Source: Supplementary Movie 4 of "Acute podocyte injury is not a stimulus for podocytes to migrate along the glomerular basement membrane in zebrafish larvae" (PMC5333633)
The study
The authors injure podocytes, the cells covering the capillaries of the kidney glomerulus, in living transparent zebrafish larvae and follow them by two-photon microscopy. In the injury strains, podocytes make the bacterial enzyme nitroreductase, which turns the drug metronidazole (MTZ) into a cell toxin.

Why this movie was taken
It is the control for the injury time-lapse. The larva is of the ET strain (wt1a:eGFP), which lacks nitroreductase, and is kept in 5 mM MTZ. eGFP, shown in grey, labels podocytes and parietal epithelial cells of the pronephric glomerulus. Larvae were embedded dorsal side up in agarose. Each time point is reconstructed in 3D from a z-stack of about 79 µm in 1 µm steps and drift-corrected. Single panel, 23 frames covering 24 h according to the text; no clock is printed and the frame interval is not stated. Scale bar 20 µm. The larva's age is not stated for this movie (comparable injury films start at 4 days).

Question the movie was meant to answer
What happens over time to the labelled cells, their positions and their fluorescence in a larva given MTZ but lacking the enzyme?

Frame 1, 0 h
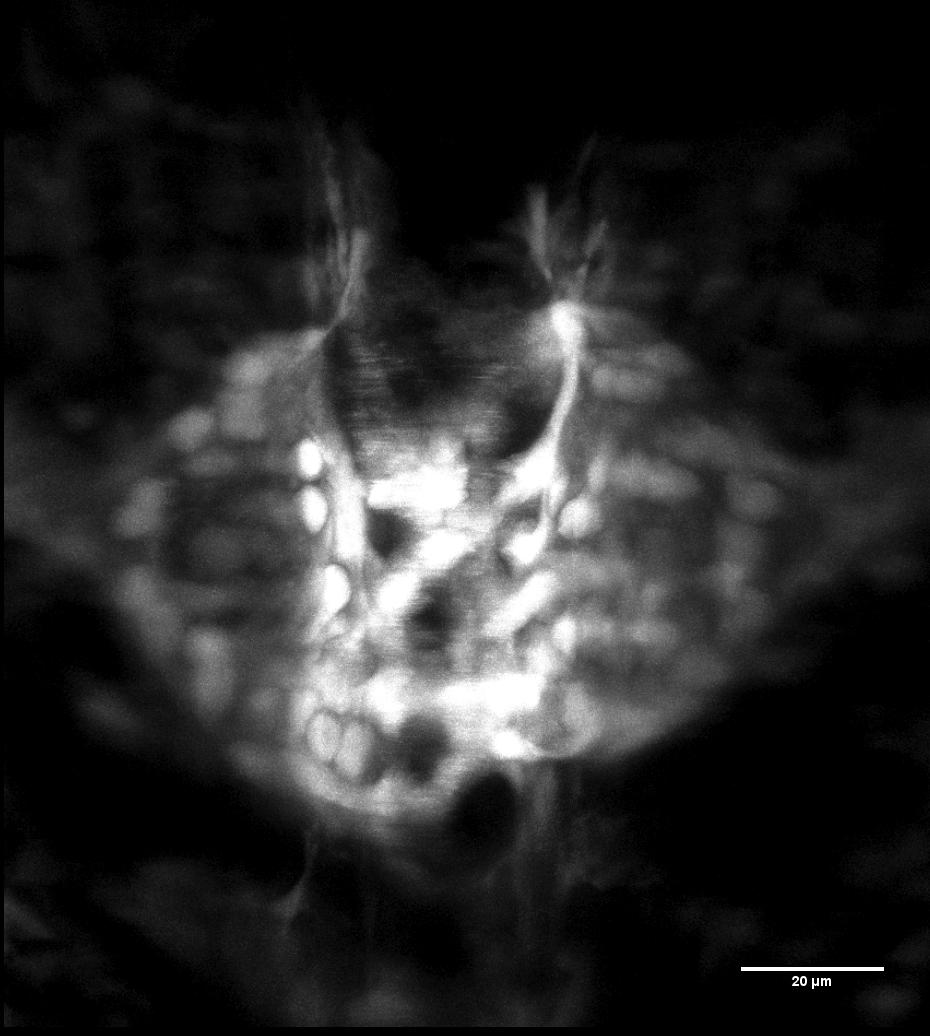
The pronephric glomerulus is the larva's single midline blood filter, formed in zebrafish by fusion of a left and a right half (PMC3445478). Podocytes wrap its capillary loops, and in zebrafish generally their interlocking foot processes and slit diaphragms hold back large proteins while water and small solutes pass into Bowman's space and on to the paired tubules. Parietal epithelial cells line the capsule around that space. The wt1a promoter drives eGFP in both cell types, so brightness reports promoter activity and retained cytoplasmic protein, not filtration itself.

This larva lacks nitroreductase, so MTZ should stay a largely harmless prodrug. The film therefore tests whether drug, embedding and repeated laser exposure alone make podocytes round up, detach or lose eGFP.

At the start the tuft looks intact. Strongly labelled cells, probably podocytes, form a compact core about 40 µm wide, moulded around unlabelled round gaps that are probably capillary lumens, though some could be capsular space. Smooth ovals about 5 µm across within the core are probably nuclei or small cell bodies. Dimmer, blurrier cells flank it on both sides. They are probably podocytes of the two lateral lobes, with parietal cells along the outer rim, and overlying tissue may account for their dimness. Slender labelled strands run from the tuft's edges beside a dark midline space, probably a vessel. I see no obvious fragments or detached cells, but saturation in the core could hide subtle damage.

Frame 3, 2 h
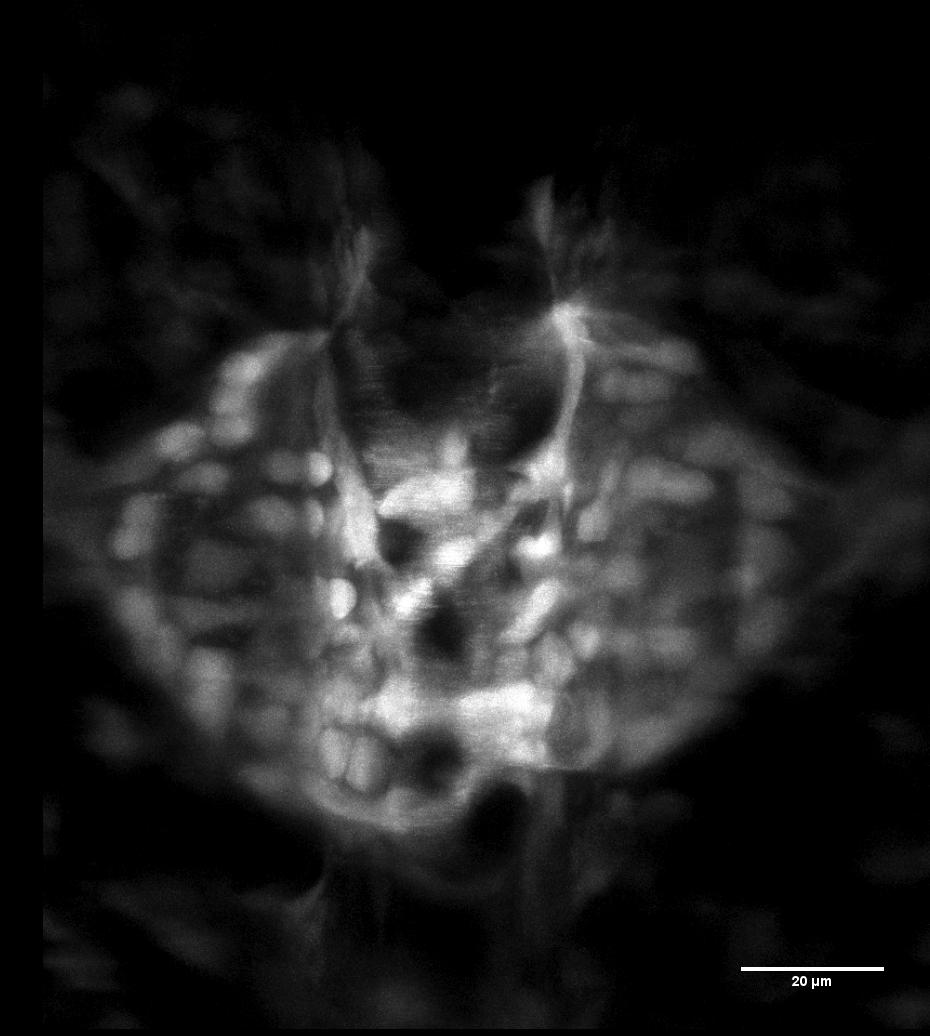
The podocytes are holding their places, as expected if MTZ stays an inactive prodrug without nitroreductase. The same strongly labelled cells can be followed through the interval: the oblique row bridging the tuft, the broad transverse band and the paired ovals keep their neighbours, and the unlabelled gaps between them stay open. I see no rounding, blebbing or detachment. Two hours is early, however, so this does not yet rule out slow toxicity.

The core's eGFP signal falls steadily, by about a quarter, while the cells of the flanking lobes lose less than a tenth; on one side their bodies hold their brightness and become clearer. Failing podocytes would probably change shape as well, and even bleaching should not spare their neighbours. A slight shift in tissue depth, perhaps with some bleaching, is more likely, and could also explain why two small ovals beside the tuft appear smaller and dimmer. With less glare, individual podocyte bodies and their narrow connections are easier to separate, revealing intact architecture that saturation partly hid at the start.

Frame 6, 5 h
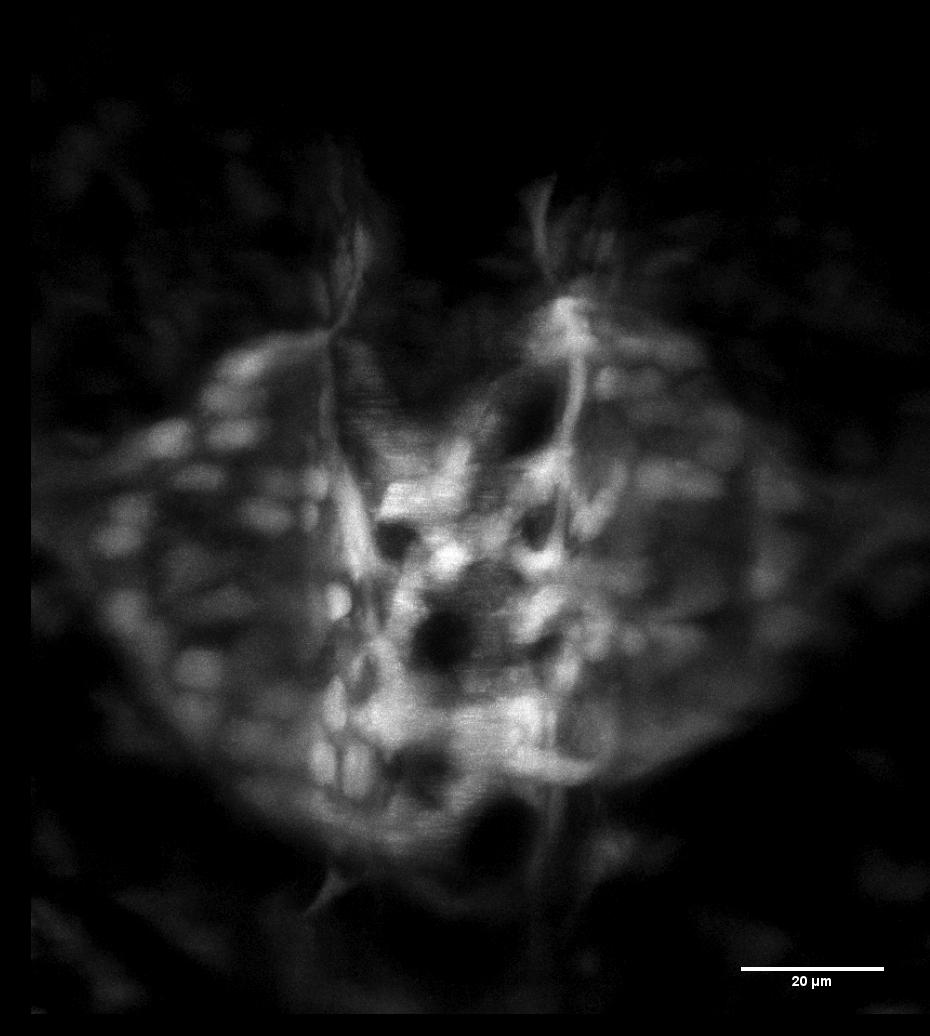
The podocytes stay on the tuft through 5 h, but the outline of the core changes gradually. The oblique row that bridged it at 2 h becomes less continuous, leaving a bright cluster with labelled strands arching over the largest unlabelled gap. On one side, a small gap framed by labelled cytoplasm becomes clear from 3 h onward. The paired ovals stand more distinctly apart, while the transverse band persists.

Cells in the flanking epithelium also change in apparent shape and prominence, so a slow shift in the depth sampled probably accounts for much of this. Growth of the tuft or small podocyte shape changes could contribute, but cannot be separated here. Dying podocytes would be expected to round up, bleb or shed; I see none of these, and the gaps stay open. Core eGFP dims mainly by 3 h and then roughly holds, so the steady fall noted earlier has not continued, which argues against progressive loss of cytoplasm or strong cumulative bleaching.

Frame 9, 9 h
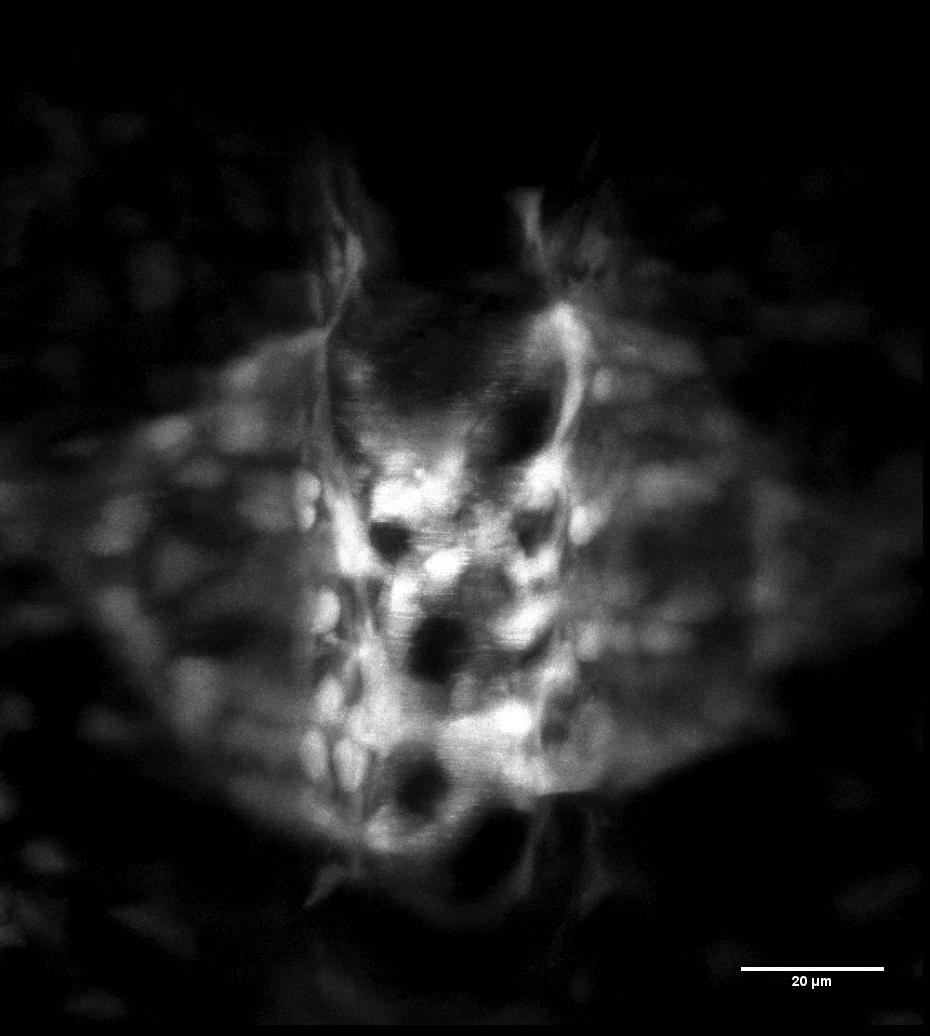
The podocytes keep their cytoplasm and their places through 9 h, so the drug still shows no visible toxicity without the enzyme. Core eGFP climbs to about four-fifths of its starting level, most clearly from 7 h on, undoing part of the early dimming. This further weakens the case for cumulative bleaching or leaking cells. The main podocyte clusters, the transverse band and the paired ovals can all be followed.

The gap beyond the transverse band, open from the start, narrows from about 10 to 8 µm and becomes rounder by 8 to 9 h, while the largest gap inside the tuft widens slightly. The band narrows to a waist at its middle. Beside it, a labelled spur shortens as a rounded, dim profile and a small gap emerge. Capillary or podocyte reshaping could do this, but the flanking cells also lose some of their separate outlines with little change in brightness, so a change in sampled depth may contribute.

Fine line-to-line jitter in the tuft, much weaker in the flanks, probably reflects pulsation, hinting that the vessels are still perfused.

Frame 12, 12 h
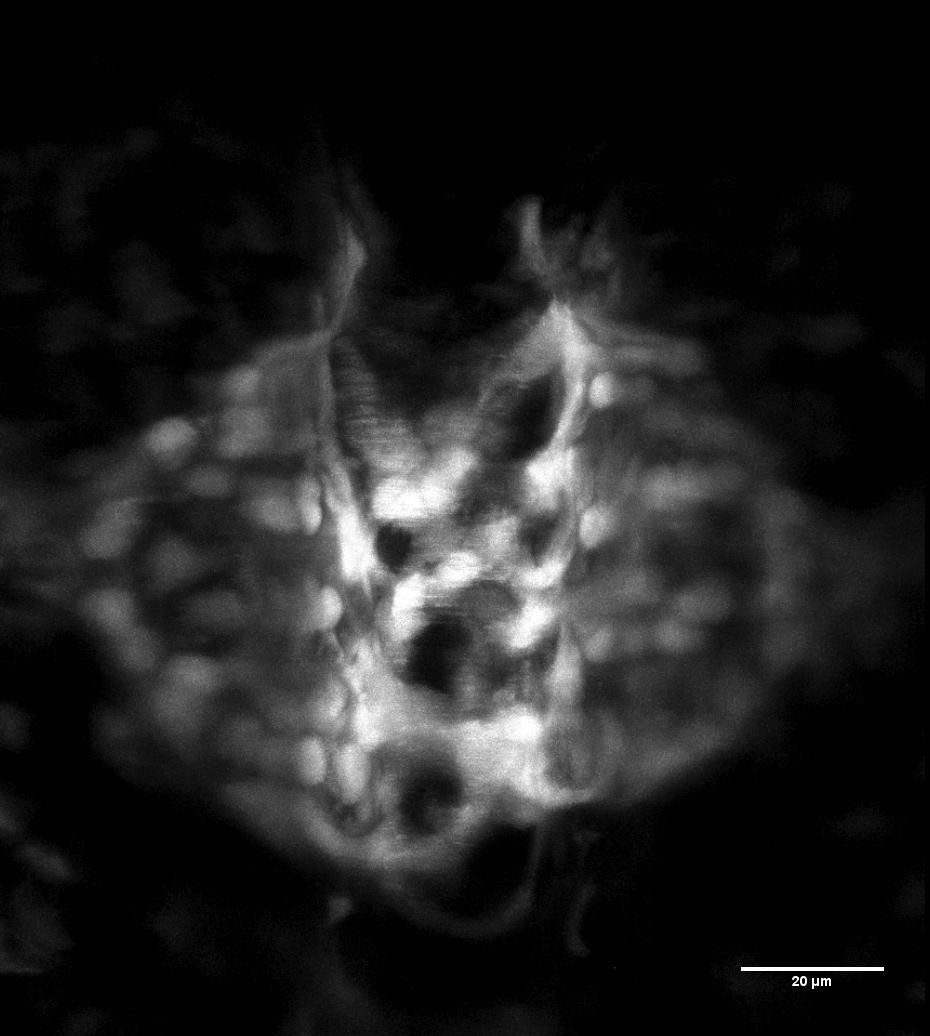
Halfway through the day, the podocytes are still attached to the tuft and still retain eGFP, so neither MTZ nor repeated imaging has caused visible damage. The main clusters, the row below the small round gap and the transverse band can be followed from hour to hour. I see no rounding, blebbing or shed cells, and core signal stays broadly stable.

The small gap beside the band is lost by 10 h, replaced by a dim, ringed profile, and the round gap beyond the band becomes somewhat larger again by 12 h. The flanking cells on one side brighten slightly, but the other side gets no sharper, so the flanks do not simply return to an earlier view. Shifting depth can explain the gaps that come and go, while capillary or podocyte reshaping remains possible. A darker space also becomes clearer between the upper clusters by 12 h, and a thin labelled arc, probably parietal epithelium, stands out around the gap at the tuft's far end. Slow growth could contribute.

Line-to-line jitter persists in the upper half of the tuft, consistent with continuing pulsation, although filtration itself is not measured.

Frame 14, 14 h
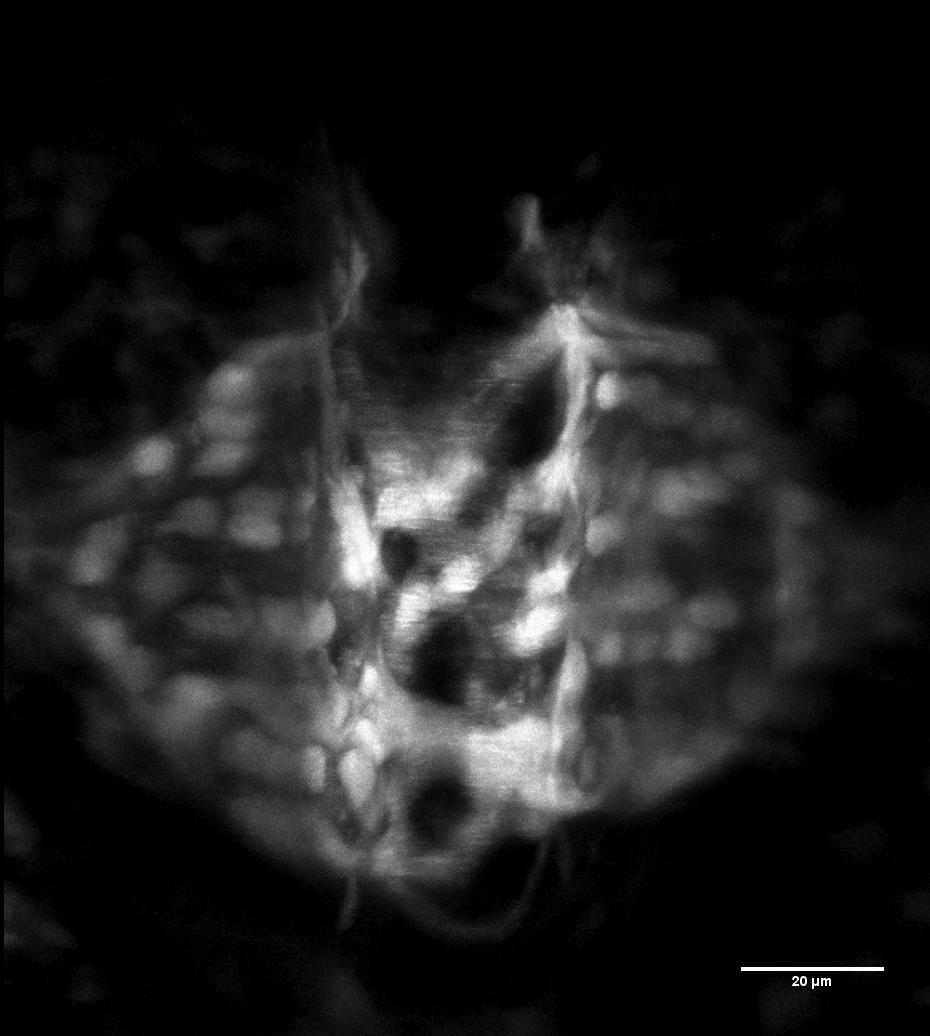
The podocytes remain spread over the tuft and keep their eGFP, so 14 h in MTZ still brings no clear sign of toxicity. The upper cluster and the row between the small and large gaps can be followed throughout, and both gaps stay open. Core signal dips slightly by 14 h, within its earlier swings.

The podocyte row now continues as an oblique strand toward the opposite edge, while the dim ringed profile above the large gap gives way to darker space. Along one flank, small ovals beside the transverse band separate stepwise at 13 and 14 h as that end of the band dims. Because cells emerge as others fade, shifting depth remains likelier than migration or division, though small podocyte shape changes could contribute.

Fine specks stand out between the large gap and the band from 13 h. They could be podocyte processes, vesicles or a little debris, but neighbouring cells show no blebbing or rounding. Continuing line-to-line jitter again suggests pulsation.

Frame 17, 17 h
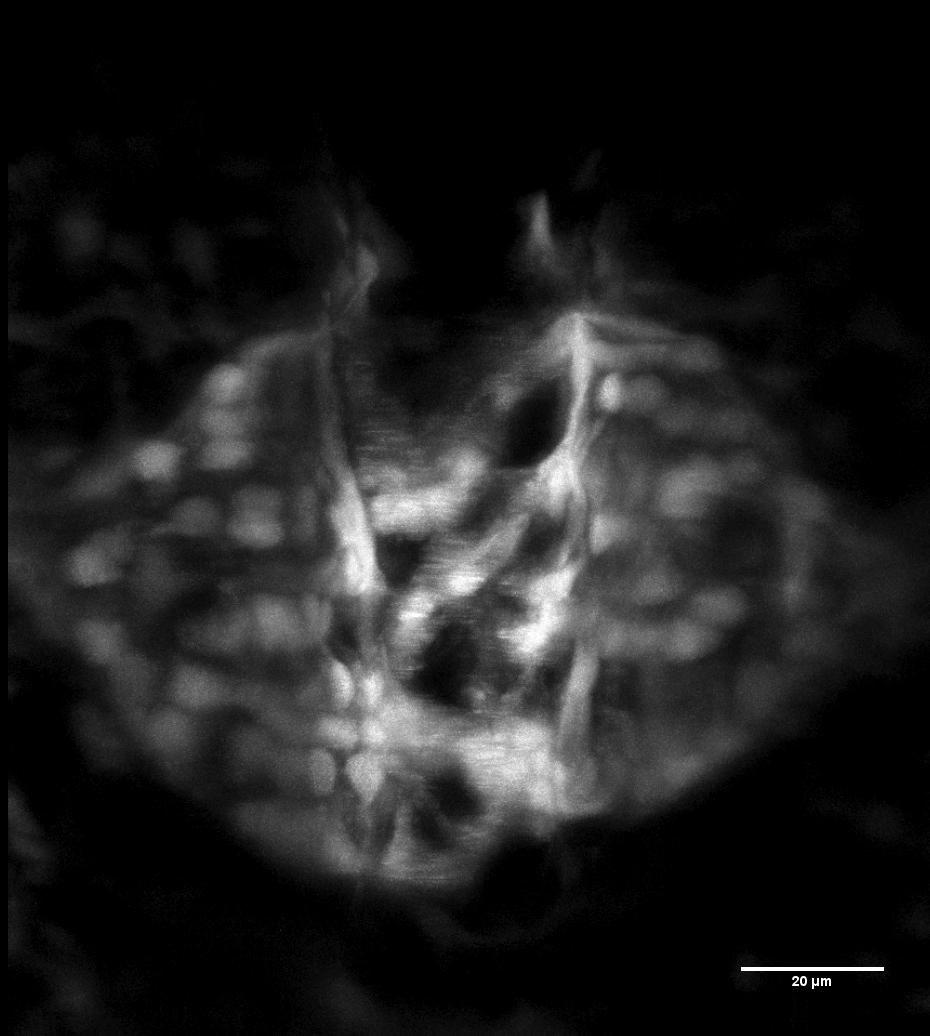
The podocytes stay anchored through 17 h and still retain eGFP, with no rounding, blebbing or shedding, so MTZ without the enzyme remains well tolerated. The upper cluster, oblique strand and transverse band keep their neighbours, although the core dims modestly.

Two podocyte bodies opposite the oblique strand, distinct at 14 h, blend into one irregular, elongated profile. From 16 h a thin labelled strand runs from it toward the band, probably a podocyte process. The small gap beneath the upper cluster widens into a wedge, while the round gap beyond the band is progressively invaded by labelled cytoplasm and is crossed by strands at 17 h. The thin capsular arc fades as the ovals at the band's other end become clearer. Such opposite changes again favour a shift in sampled depth over capillary closure, though slow podocyte reshaping could contribute.

The specks beside the large gap persist without accumulating, making ongoing fragmentation less likely.

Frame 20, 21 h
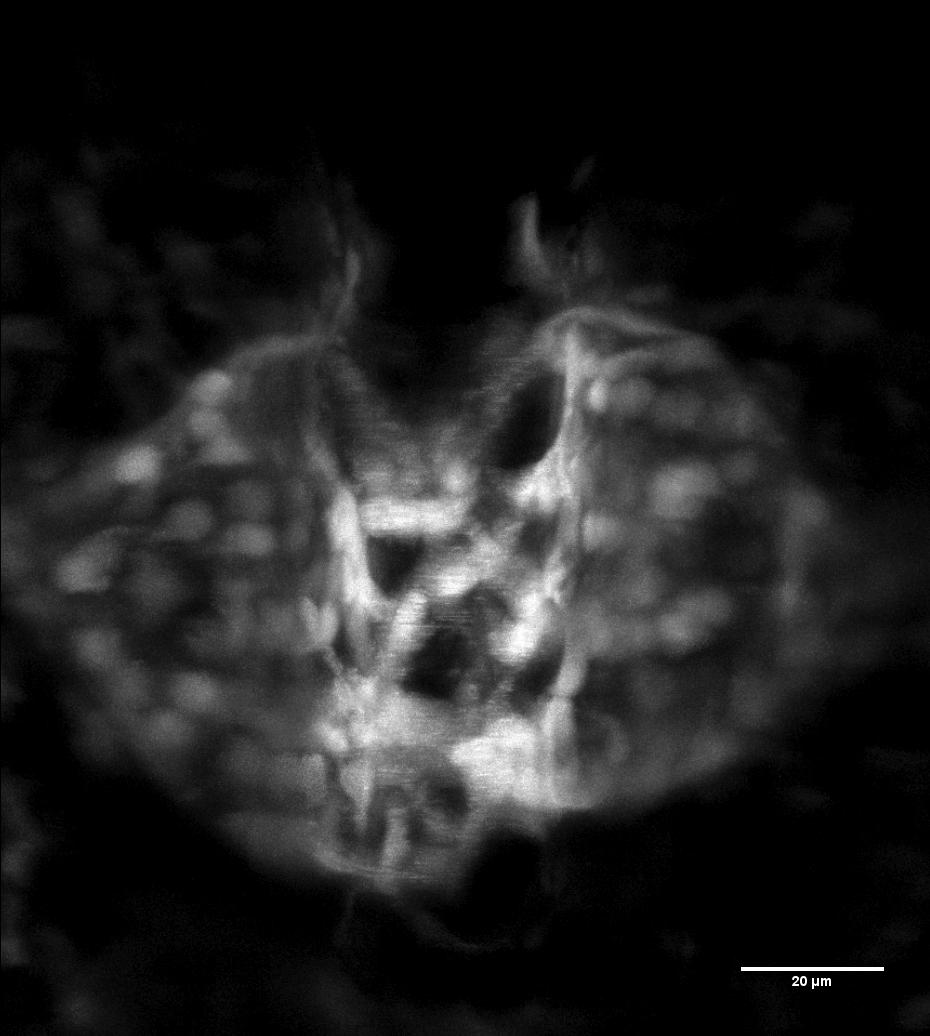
The podocytes remain seated on the tuft and keep their eGFP through 21 h, with the core at least as bright as at 17 h. The modest dimming reported then was therefore not the start of cytoplasmic loss, and late MTZ toxicity without the enzyme looks increasingly unlikely.

Local shapes do change. The upper podocyte cluster becomes a sharper, straighter bar, with small rounded profiles above it by 20 h. The oblique strand turns patchier toward its far end, while its near end lengthens into a rod reaching the transverse band. The ovals at one end of the band blend into short strands, and its other end becomes a compact bright mass. A space opens beside it, while labelled strands further occupy the round gap beyond.

The thin process to the band is clearest at 19 h, then beaded. Early fragmentation could do that, but the neighbouring cell bodies are intact and the specks do not clearly multiply. Shifting depth, perhaps with slow podocyte remodelling, is likelier.

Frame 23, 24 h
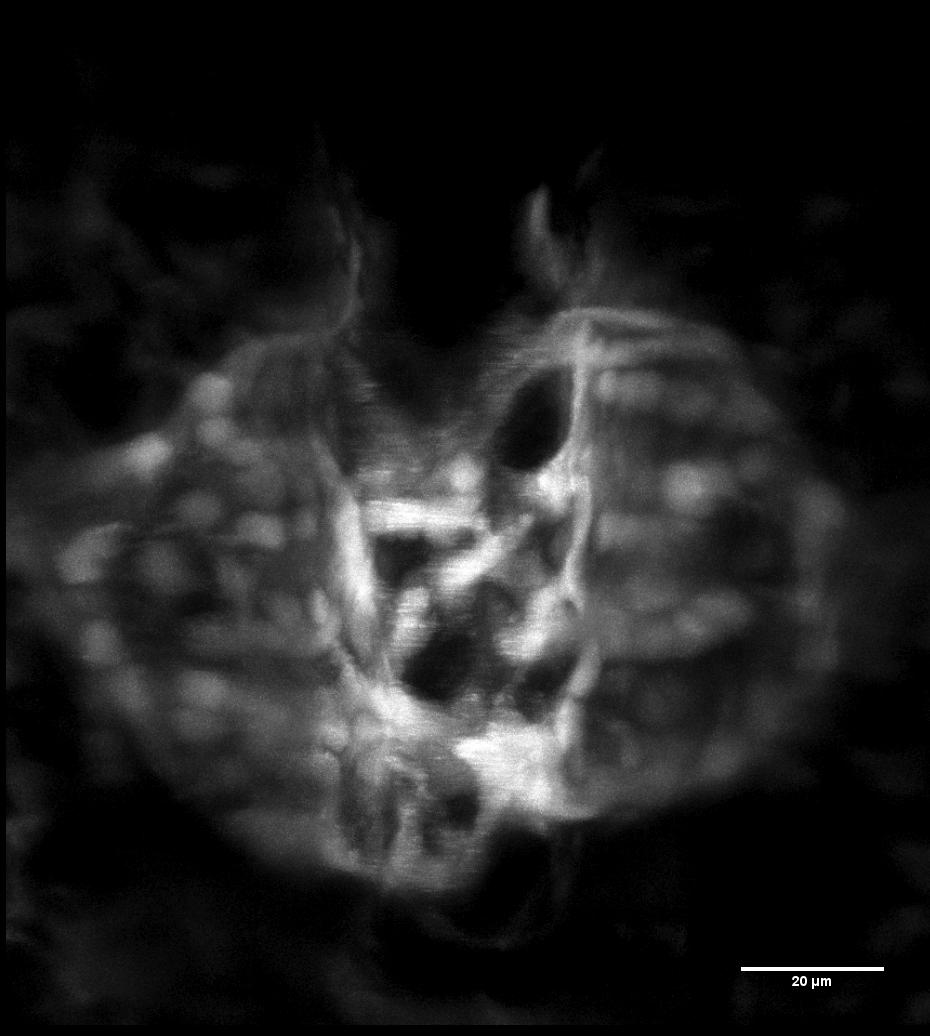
The podocytes finish the day in MTZ still attached to the tuft and full of eGFP, with no rounding, blebbing or shedding. The upper bar, large gap, compact mass and flanking epithelium all persist, so without nitroreductase neither the drug nor the imaging has caused visible injury here.

Local shapes still shift. The rod that reached the transverse band at 21 h retreats to a short oval by 22 h, while the oblique strand sharpens and meets the upper bar by 23 to 24 h. A longitudinal labelled strip joins the band as the ovals at that end fade. This reversal again favours shifting depth, though slow podocyte remodelling remains possible. The thin process briefly reappears at 23 h; by 24 h small rounded profiles edge the band there, but intact neighbours argue against spreading fragmentation.

Jitter continues, consistent with pulsation. Cytoplasmic eGFP cannot exclude foot-process or filtration defects, but podocyte loss in nitroreductase larvae could not readily be blamed on MTZ alone.

